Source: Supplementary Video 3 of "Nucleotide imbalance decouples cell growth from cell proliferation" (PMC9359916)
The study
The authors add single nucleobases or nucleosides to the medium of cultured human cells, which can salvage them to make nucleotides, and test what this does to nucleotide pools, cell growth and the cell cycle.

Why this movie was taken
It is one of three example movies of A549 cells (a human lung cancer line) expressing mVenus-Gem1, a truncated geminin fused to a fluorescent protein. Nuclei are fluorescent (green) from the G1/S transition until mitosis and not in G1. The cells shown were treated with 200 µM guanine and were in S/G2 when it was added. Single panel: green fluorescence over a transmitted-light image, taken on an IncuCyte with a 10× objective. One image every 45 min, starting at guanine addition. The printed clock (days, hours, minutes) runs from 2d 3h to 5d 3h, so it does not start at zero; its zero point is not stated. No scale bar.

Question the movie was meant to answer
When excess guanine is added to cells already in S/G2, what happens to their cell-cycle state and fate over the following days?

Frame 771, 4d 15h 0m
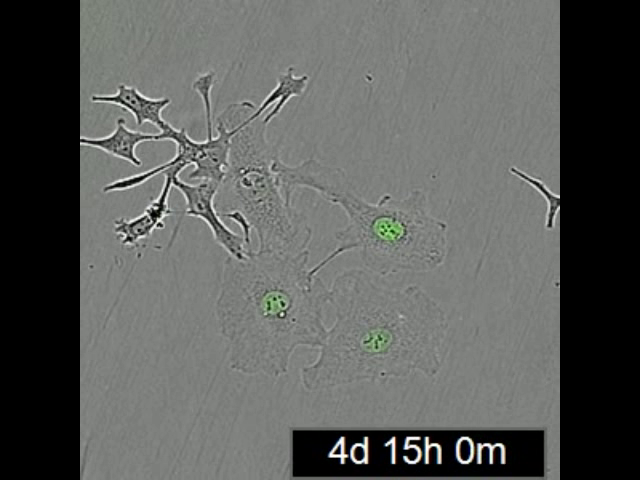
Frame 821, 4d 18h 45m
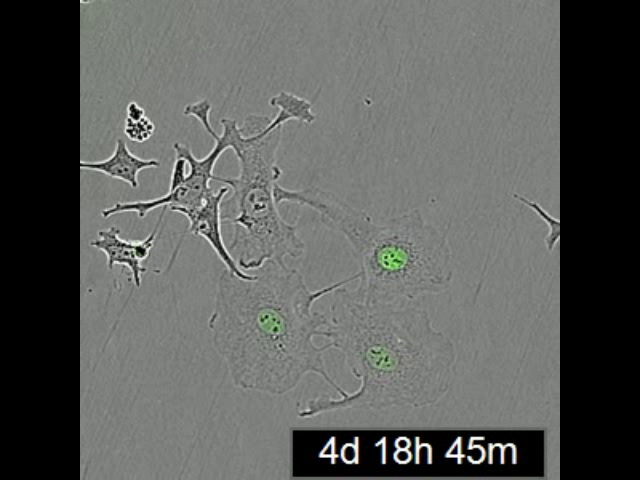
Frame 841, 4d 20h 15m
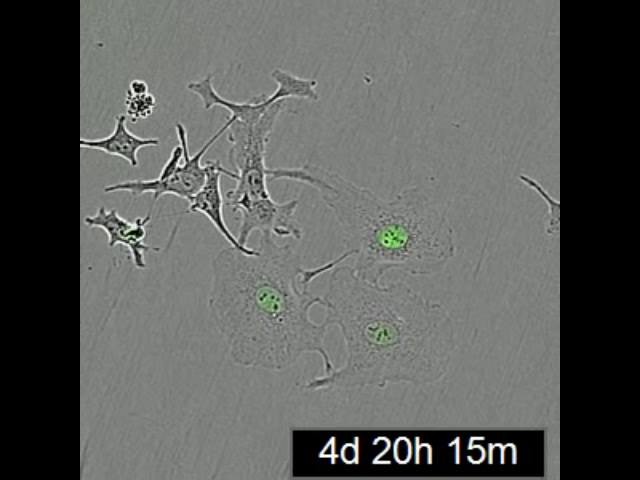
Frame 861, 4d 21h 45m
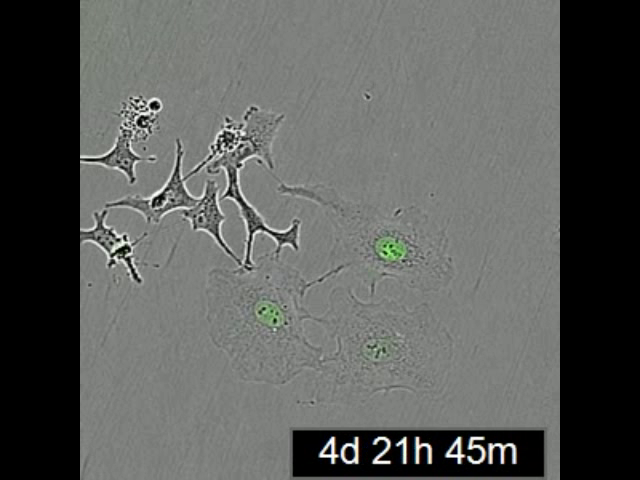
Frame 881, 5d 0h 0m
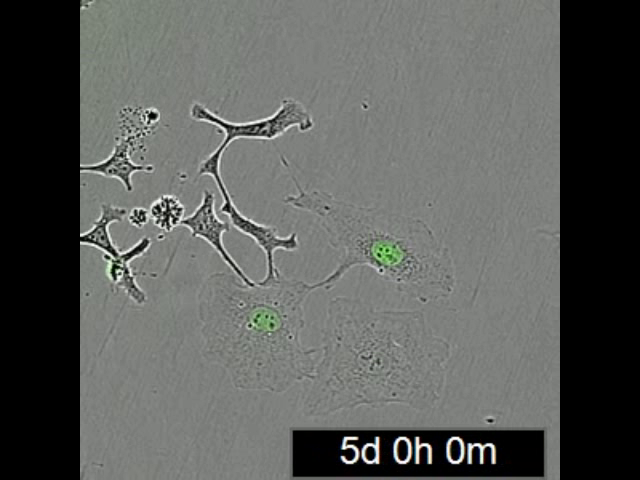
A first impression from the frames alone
Two daughters gradually lose mVenus-Gem1 without rounding or dividing. Seen: the upper left nucleus is positive at 4d 9h 45m and essentially dark by 4d 12h 45m. The lower right fades over several hours and is negative by 5d 0h. Each keeps one visible nucleus in a flat cell during the fade while other nuclei stay positive, so an imaging dropout does not explain it. Known: geminin is normally destroyed by APC/C in mitosis, and mitotic bypass through p21 and APC/C-Cdh1 loses this reporter slowly [PMC7619399]. Inference: purine imbalance may end in permanent exit with partly or fully replicated DNA, not only slow S phase, and that fate is easily miscounted as G1.

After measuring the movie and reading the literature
Guanine-stalled cells lose S/G2 marker without dividing
In excess guanine, two of four tracked daughter cells lost the fluorescent S/G2 marker over several hours while flat and undivided (only one was followed long enough to be secure), as did two clear cells in a second guanine movie, whereas 21 of 21 resolved losses in one untreated movie accompanied division.

What cannot be tested comes first: these movies carry no DNA, EdU, p21, CDK or APC/C readout, so the mechanism behind the loss is inference.

Cells carrying mVenus-Gem1 should be green from S-phase entry until mitosis. Here two mothers, already in S/G2 when guanine was added, divide, and their four daughters turn green about a day later. Two of the four then go dark without dividing.

The pixels support that. The upper left daughter holds a steady signal until 4d 9h 45m and is near zero by 4d 12h 45m. The lower right declines from 4d 14h 15m, steeply after 4d 21h, and is dark at 5d 0h. Their two sisters brighten over the same hours and the background does not fall. Each fading cell stays flat with one nucleus and visible nucleoli. The upper left is then undivided for about 12 h; the lower right is seen for only 3 h, so just one of four is secure.

In the second guanine movie two more cells clearly fade while flat, among 18 automatic tracks; others divide, and some lose green while contracting. In the untreated movie 21 of 21 resolved losses accompany rounding or paired daughters, judged by eye.

Evidence against a simple reading comes from the movie itself. Both mothers dimmed while flat about two hours before dividing, in the frame in which background glow dropped. Flat dimming alone therefore does not prove bypass; the lack of later division does. My half-lives are also shorter than published bypass values, although the thresholded display shortens them.

The best explanation is exit from prolonged S/G2 without mitosis, perhaps through p53/p21 and APC/C-Cdh1. The paper supplies a suitable setting: replication-stress signalling, raised p53, long S/G2, later senescence in a subset. Halted reporter synthesis or early sickness remains possible, although protein synthesis is reported unchanged.

I did not find this in the paper. Its scheme equates reporter loss with mitosis and its fate plots have no category for undivided exit; Methods do not say how such a cell was scored. Extended Data Figs. 5 and 7, Fig. 6 and the source data were not opened. The miscounting concern is reasonable but unproven, and "permanent" exit is not shown.

The phenomenon is known: aphidicolin or cyclin E does it to mVenus-Gem in U2OS cells, with p53 and Cdh1 required (PMC7619399). What is left as new is the trigger, excess guanine, in a handful of A549 cells.

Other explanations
1) Loss of reporter synthesis, or early cell deterioration: about 20%. For: UL later becomes thin and retracted; contracted cells in Video 2 also lose green. Against: the paper reports unchanged protein synthesis; Gem1 should be fairly stable while APC/C is off (established knowledge); UL was flat during the fade. Not excluded.
2) Pre-mitotic decline before an unseen division: about 2% for UL (12 h undivided), about 20% for LR (3 h), given that both mothers dimmed 2.25 h before dividing.
3) Missed mitosis or slippage between frames: about 5%. Against: unchanged single nucleus with nucleoli, decline over 3-10 h. LR has one 90-min gap.
4) Display or imaging artefact: about 3% for UL and track 6. Against: neighbours and background stable. For: such a change probably contributed to the mothers' dimming.
5) Dilution by a growing nucleus: under 2%; integrated green falls too.

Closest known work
PMC7619399 (opened; cited by the first reader): cyclin E or aphidicolin replication stress in U2OS, and cyclin E in RPE1, causes mVenus-Gem loss without condensation or envelope breakdown; mean half-life 230-261 min against 64 min in mitosis; requires p53, Chk1/Wee1 checkpoint and Cdh1. Same: reporter behaviour, replication stress, long S/G2. Differs: cell line and trigger, and it has the H2B, Cdt1, DNA and genetic tests missing here. LEFT AS NEW: only the trigger, excess guanine, in a handful of A549 cells.
PMC12316910 (abstract only): G2 DNA damage, p21-driven collapse of G2 to G1, tetraploid arrest.
PMC5418196 (abstract only): residual CDK activity, p21 and APC/C-Cdh1 degradation in G2, senescence after DNA damage.
PMC7327477 (abstract only): IMPDH inhibition, p53, G1 arrest versus S-phase damage; no bypass in the abstract.
Five searches gave no report of bypass after nucleobase excess; the search covers open titles and abstracts only.

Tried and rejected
Global dropout, bleaching and background offset (rejected for UL and LR: neighbours and background). Missed mitosis (rejected for UL). "Any flat dimming means bypass" (rejected: both mothers dimmed while flat and then divided). Counting every lost automatic track in Video 2 as bypass (rejected: mitoses, tracking errors, contracting cells, stage jumps; two are clear). "Permanent exit" and "partly replicated DNA" (no data). A precise degradation rate (rejected: thresholded overlay). Correction to my first draft: it gave neighbour loss in Video 2 as at most 25%; track 3 reached about 29% by frame 855, and contracted tracks 5 and 14 fell more.

